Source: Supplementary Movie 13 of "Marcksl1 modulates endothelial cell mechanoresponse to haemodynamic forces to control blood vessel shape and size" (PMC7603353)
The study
The authors film blood vessels in living, anaesthetised zebrafish embryos and ask how the actin cytoskeleton at the endothelial cell cortex relates to cell shape and vessel diameter under blood flow.

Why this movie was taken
It tests the role of branched actin by blocking Arp2/3 with CK666, with a DMSO control. Embryos are 2 days old, when the intersegmental vessels (ISVs) and the dorsal longitudinal vessel they join (DLAV) are perfused. The marker is most likely kdr-l:ras-mCherry, which labels endothelial membrane, shown in inverted grey (dark = more signal). The first frame is labelled DMSO and the last CK666; the two conditions seem to play one after the other, each with its own clock. The paper used 200-400 µM CK666 for 1 hour; the dose here is not certain. The printed clock runs from 00:00 to 19:30, probably minutes:seconds. Scale bar 20 µm; magnification on screen differs between the parts, and the last frame has black borders.

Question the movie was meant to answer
Does blocking Arp2/3 change endothelial membrane behaviour or vessel shape, compared with DMSO?

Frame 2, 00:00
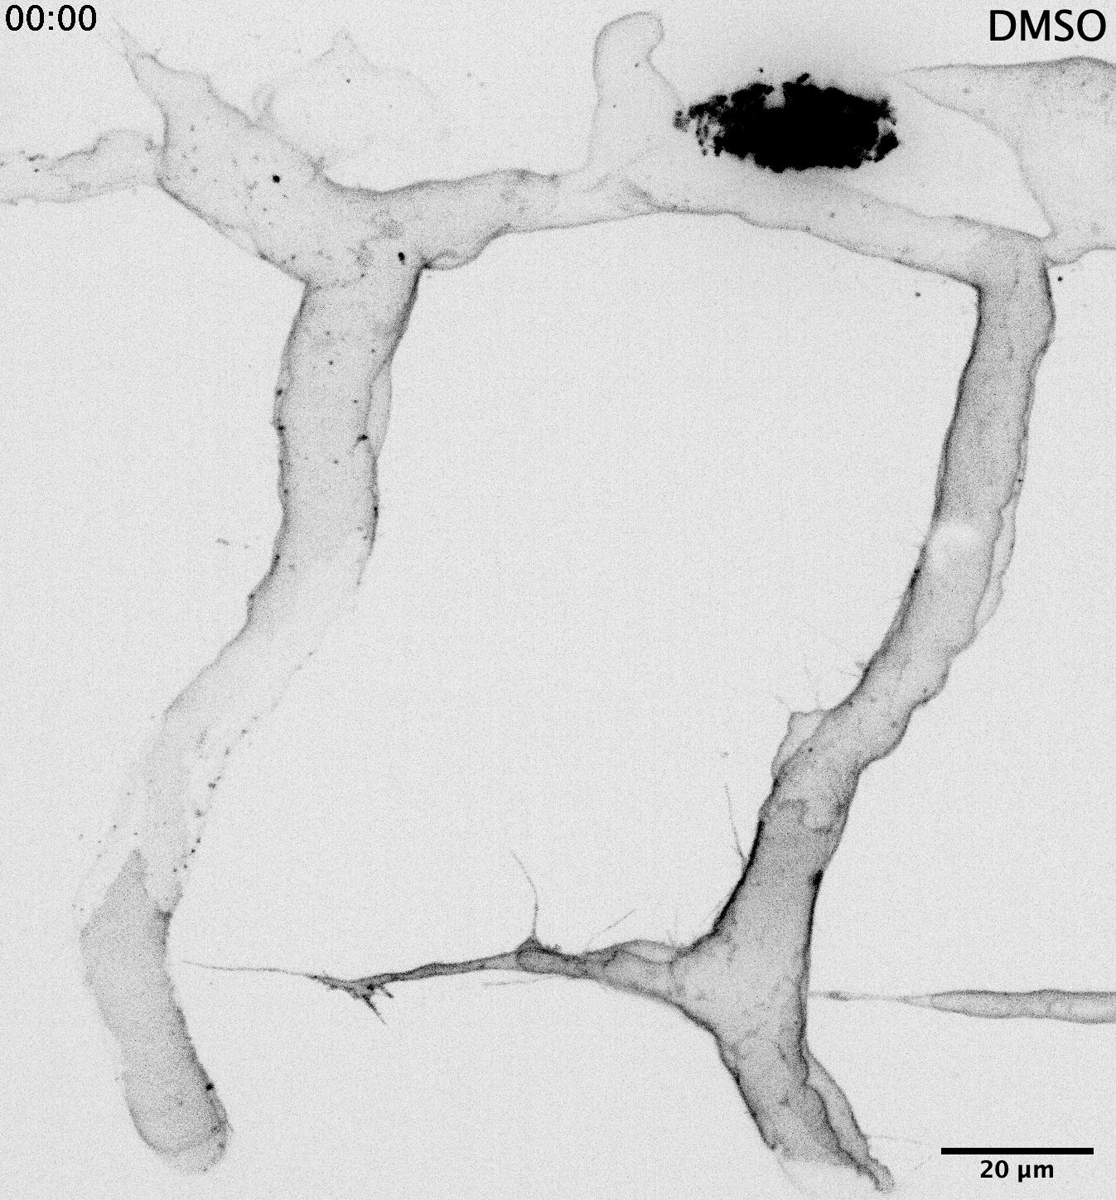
Endothelial cells here form a network of tubes: two ISVs climb between the somites and join the DLAV along the back of the embryo. Blood pressure pushes outward on each thin wall, and the cell cortex, actin and myosin under the membrane, resists it. Arp2/3 builds branched actin, typical of lamellipodia and part of many cortices, whereas filopodia rest on unbranched bundles made largely by formins and Ena/VASP. CK666 holds Arp2/3 inactive, so the test is whether membrane activity or tube width needs branched actin. This DMSO embryo is the baseline.

The ISVs are open tubes roughly 9 to 14 µm wide with mostly smooth walls, consistent with perfusion, although flow itself is not visible. Neighbouring cells carry different amounts of the membrane marker, so abrupt steps in signal, as low in one ISV, probably mark cell borders. The other ISV is still remodelling: it sends out a long side branch with a spiky tip and a thin thread toward its neighbour, probably along the horizontal myoseptum. Thin filopodia, some about 10 µm long, project from the branch and adjoining wall. Higher up, the outer membrane bulges away from the lumen wall. That bulge is probably the thick part of a cell, where the nucleus sits between lumen-facing and outer membranes; control ISVs in the same study carry similar bulges. Without a nuclear marker, a lamella remains possible.

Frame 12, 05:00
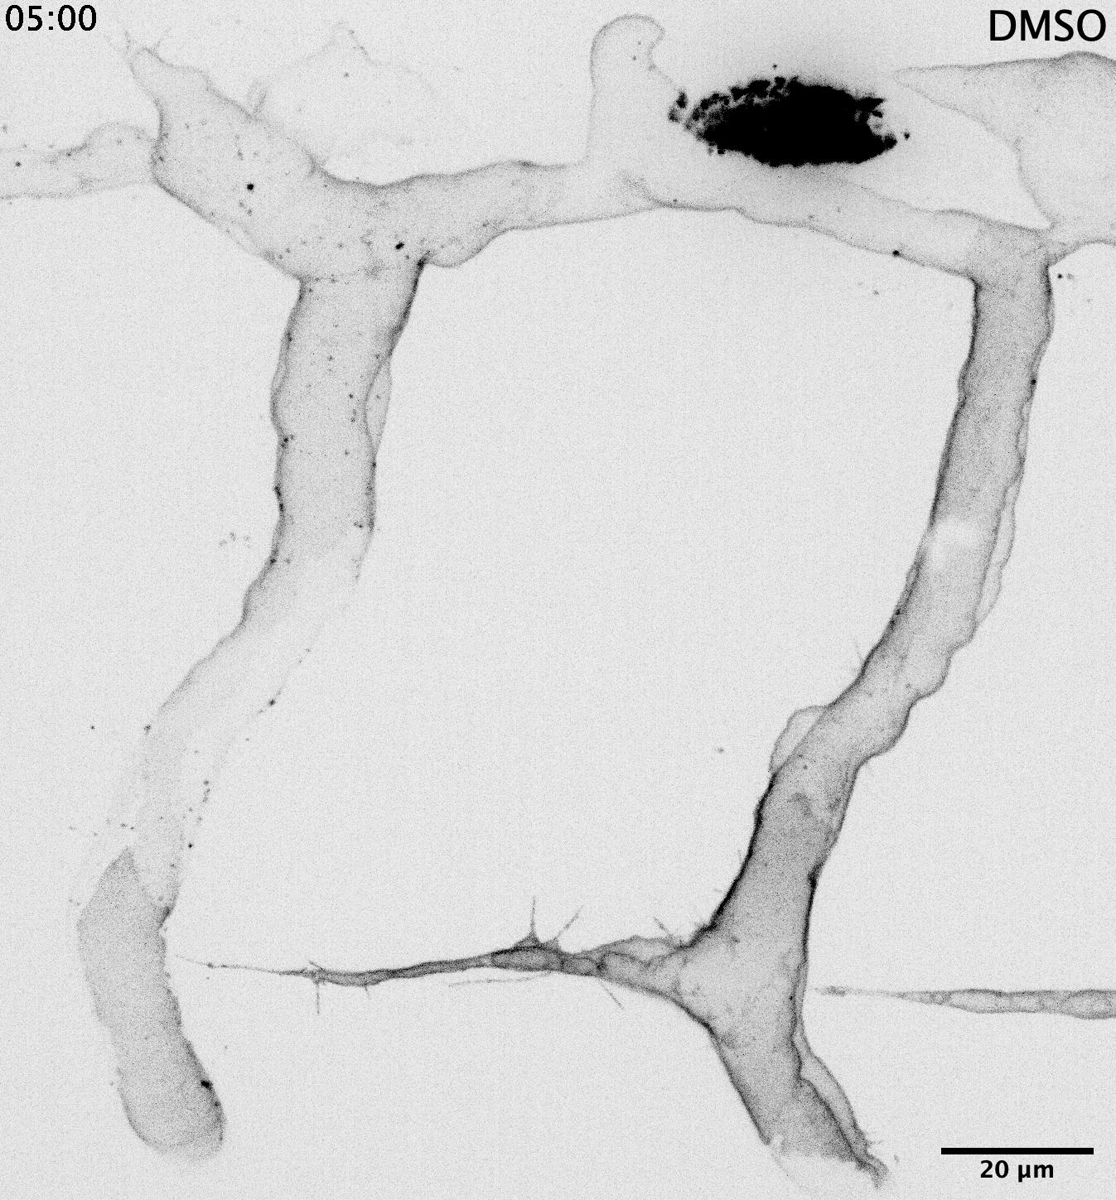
In DMSO, the branching endothelial cell reaches its neighbour and then lets go. Its leading thread meets the neighbouring ISV in projection from about 02:00, kinks at 04:30 as if held at its tip, and by 05:00 has sprung back about 2 µm. A short-lived attachment would explain the kink, but a membrane marker cannot show adhesion, and crossing at another depth is possible. Meanwhile the branch loses its longest filopodia: the one about 10 µm long gives way to a spike of about 5 µm, and the fine ones on the wall above disappear or shorten, while new short ones appear elsewhere. This is consistent with actin bundles growing at their tips and then being dismantled. The splayed tip cluster shrinks as a fresh pair of side filopodia forms nearer the tip.

The bulge beside the tube loses its fine filopodia and changes from an angular to a smooth outline, which fits outer membrane relaxing over a thick cell body once its protrusions withdraw. The ISVs hold their width, so wall tension and blood pressure seem balanced there, although one DLAV segment widens slowly by roughly 1 µm. Small membrane-marked spots shift along the walls, probably vesicles or membrane fragments.

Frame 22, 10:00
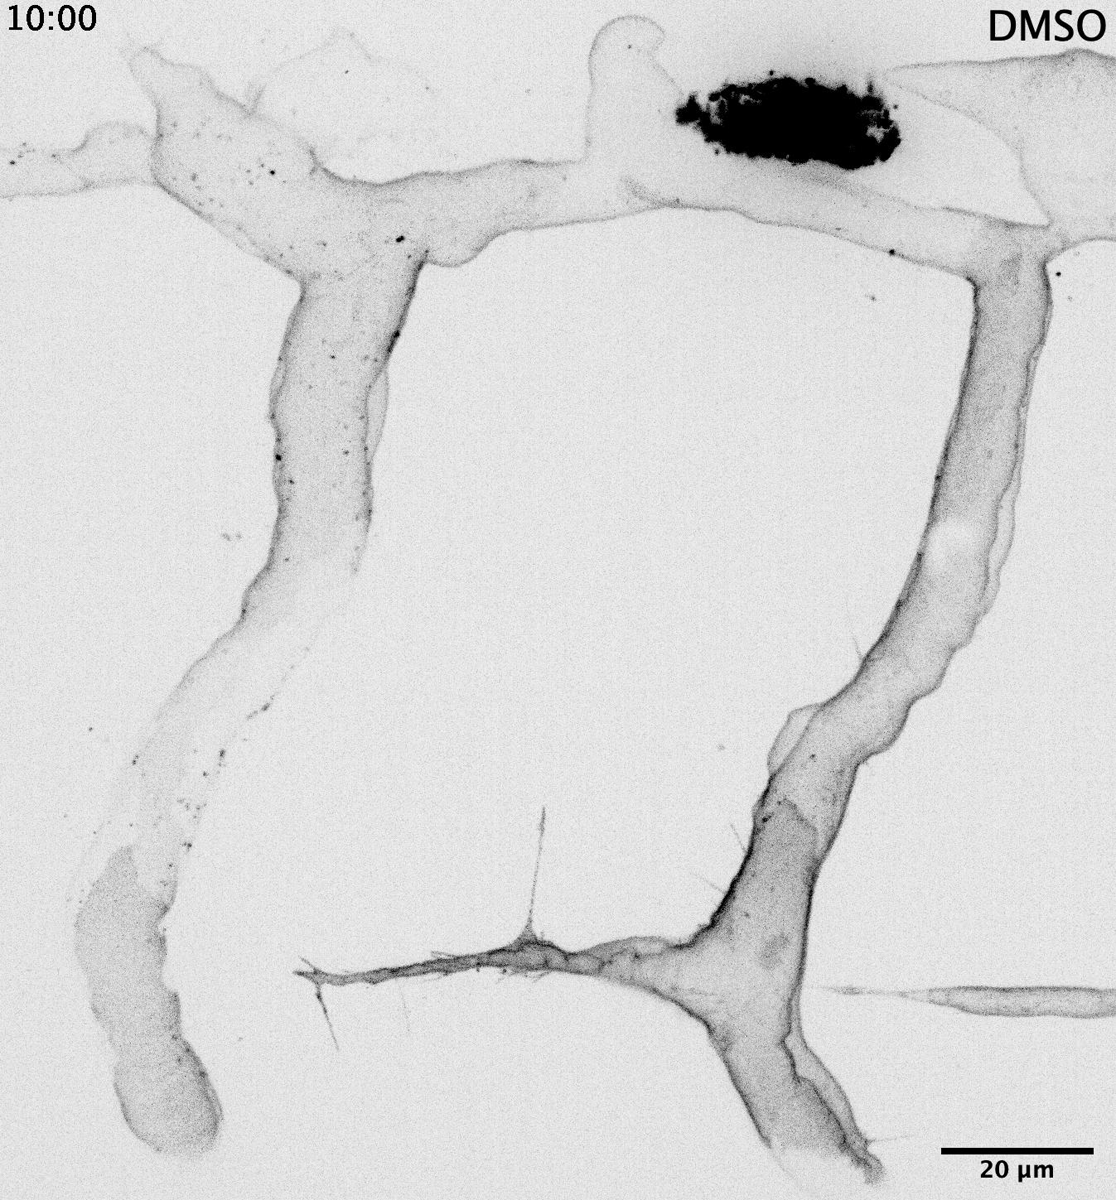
In DMSO, the branching endothelial cell now redistributes its protrusions: its leading tip withdraws while a filopodium on its flank extends. The thin thread toward the neighbouring ISV shortens steadily, at roughly 3 µm per minute, and is gone by the end, leaving a blunter, spiky tip about 15 µm further back, so the contact seen in projection before 05:00 was not secured. Weak adhesion, actin disassembly or contraction could each explain this; a membrane marker cannot separate them. Meanwhile, the short spike on the branch lengthens to about 17 µm, roughly 2 µm per minute, and another filopodium extends near the tip. Net growth this straight and slender probably reflects actin assembly in an unbranched bundle outpacing its dismantling.

The bulge beside the tube keeps its smooth, rounded form without ruffling, as expected of a thick cell body rather than an active lamella. The ISVs hold their width and the DLAV changes only slowly and locally, which shows that in the control, protrusions can turn over without altering the tube.

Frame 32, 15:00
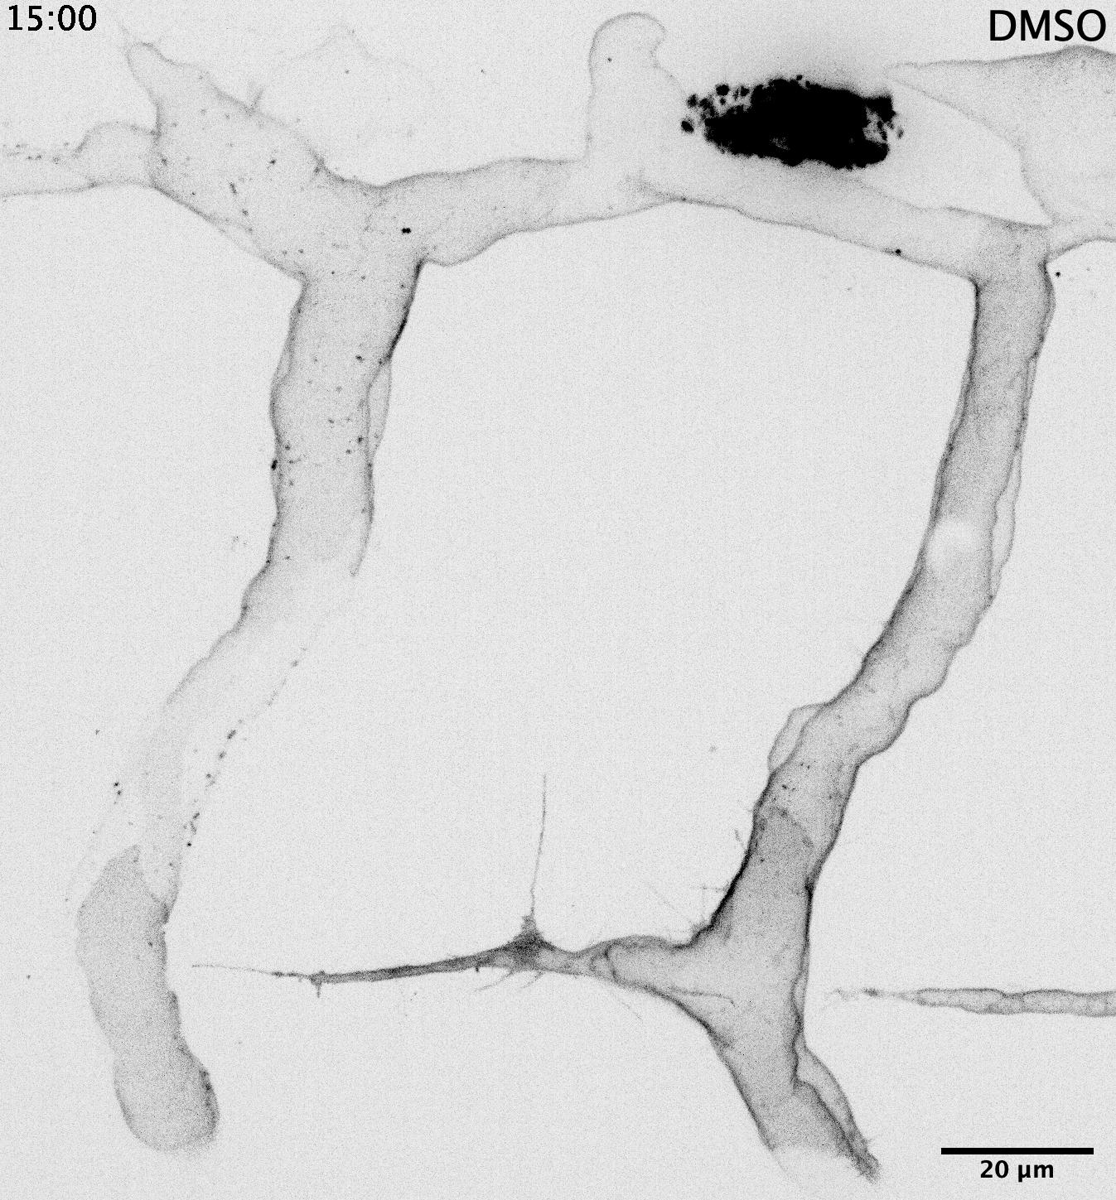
In DMSO, the branching endothelial cell probes again toward the neighbouring ISV, so the earlier withdrawal was part of a search cycle rather than an abandoned direction. A new thin filopodium emerges from the blunted tip, reaches roughly 13 to 15 µm by about 13:30, then stalls or shortens slightly. Its fastest growth is near 5 µm per minute, and it stops a few micrometres from the neighbour in this projection, with no visible contact. Meanwhile the tip's other, sideways filopodium shrinks to a stub. Local differences in actin assembly or adhesion could favour one over the other.

The long flank filopodium reaches about 20 µm by 11:00 and then stops growing, while its base thickens into a strongly marked triangular web. Membrane and cytoplasm probably gather there, perhaps starting a secondary branch; Arp2/3-dependent spreading could contribute. Because this filopodium holds its length as the tip advances, the two protrusions need not trade off. A curved contour now crosses the branch's wide root, possibly a blind lumen end. The rounded bulge beside the tube persists, and ISV widths remain stable.

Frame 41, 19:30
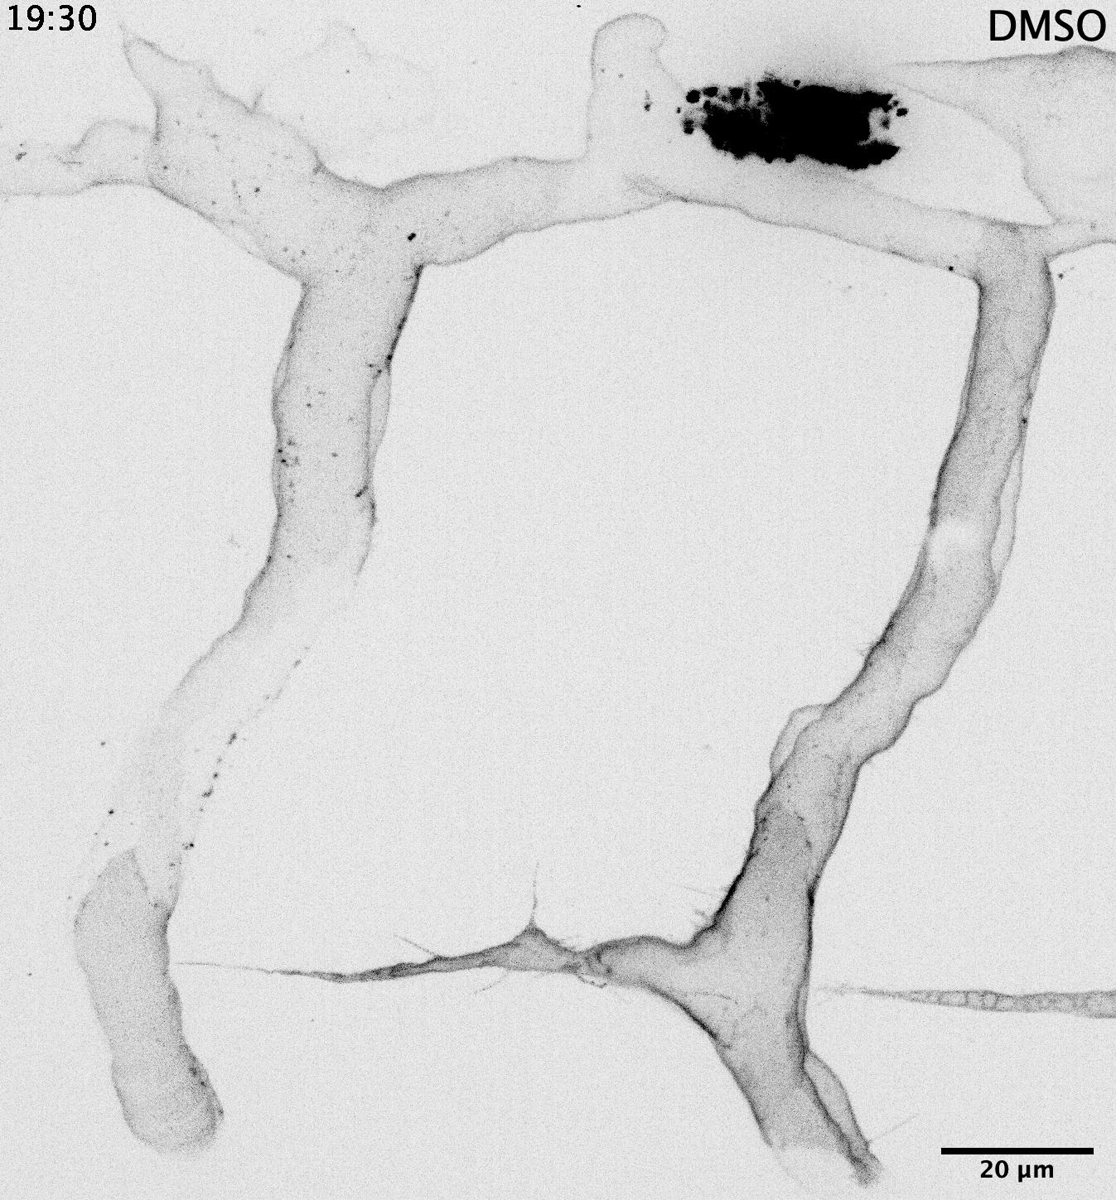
In DMSO, the branching endothelial cell shortens both of its long protrusions and then re-extends only the leading one. The flank filopodium falls steadily from about 20 to 8 µm, roughly 2.5 µm per minute, probably by actin disassembly and rearward flow, and the dense web at its base thins and flattens. This weakens my suggestion at 15:00 that a secondary branch was starting there.

The leading filopodium also pulls back a few micrometres by 17:00 before growing again to within a micrometre or two of the neighbouring ISV by 19:00; contact or adhesion cannot be confirmed. The tip loses its sideways stub and tapers into a smooth process. New filopodia appear along the branch and near the base of the parent ISV, so protrusion turnover continues.

The process reaching from beyond the parent ISV now contains a row of rounded compartments, perhaps vacuoles or early lumen segments. The bulge beside the tube and the ISV widths barely change, while one DLAV segment ends nearly 2 µm wider after a slow drift. That sets the control for CK666: active protrusions on tubes that show no sudden narrowing.

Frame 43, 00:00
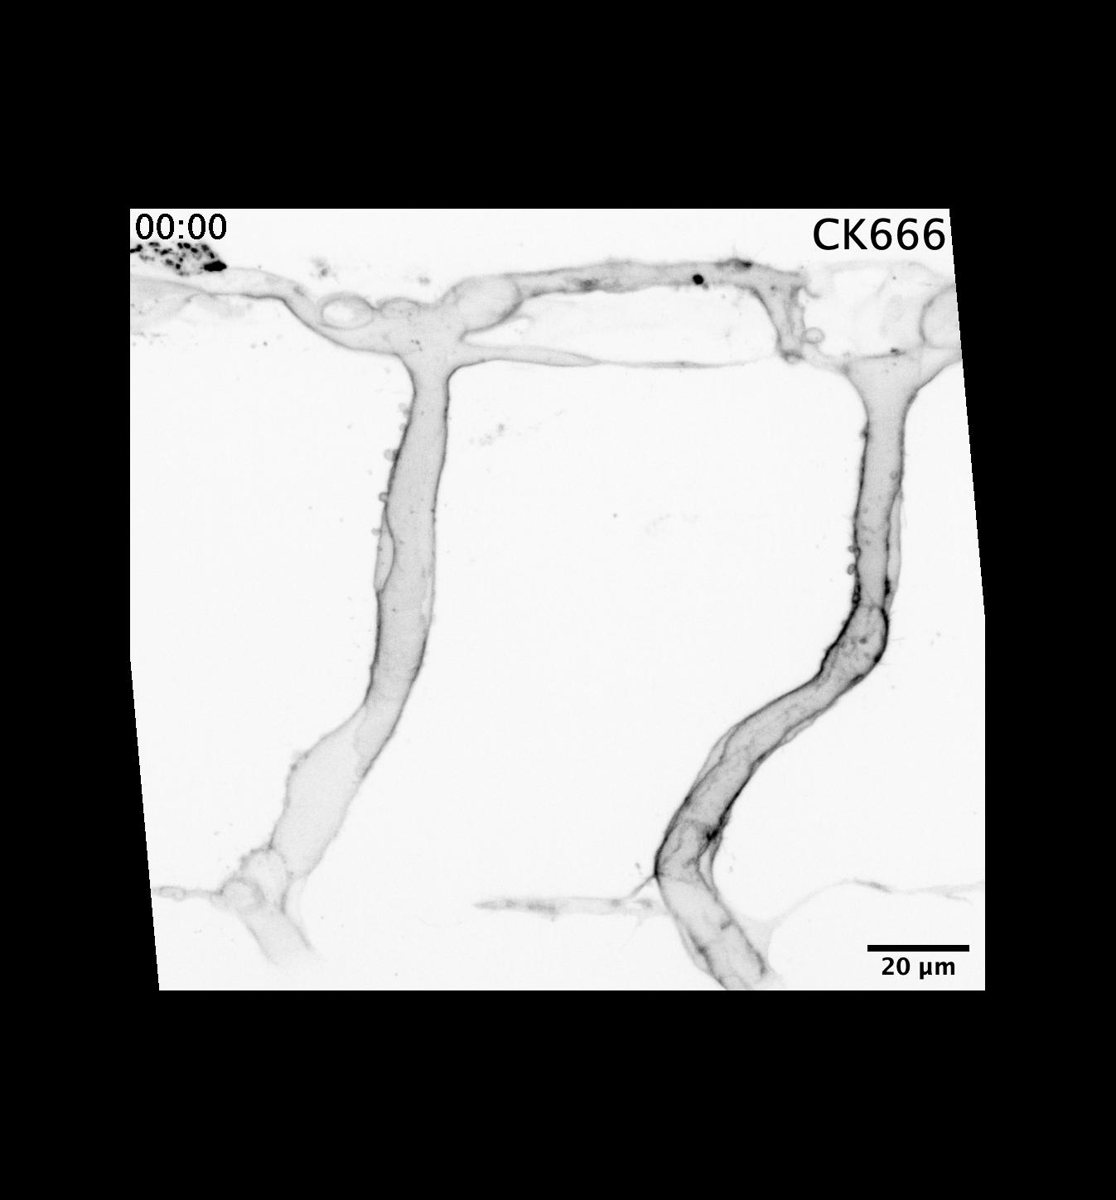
Endothelial cells in this second embryo are under CK666, so differences from DMSO compare two animals rather than a change over time; drug exposure probably began before this clock. The clearest difference is at the outer surface: small, rounded membrane buds about 1 to 2 µm across sit along the upper ISV walls, where the control mainly had smooth walls or fine filopodia. They resemble blebs, which form when pressure pushes membrane off a weakened cortex or through gaps in it. Arp2/3 loss favours blebbing in other cell types, but cell fragments or static buds could look similar until they are seen to grow or retract.

Long filopodia are not evident, although short spikes remain, and the side process looks blunt. The ISVs are open but mostly about 7 to 9 µm wide, narrower than the control, and one DLAV strand is thread-like. Cortical tension, flow or normal variation could explain this. Larger rounded compartments near the vessel junctions may be vacuoles, lumen pockets or large blebs.

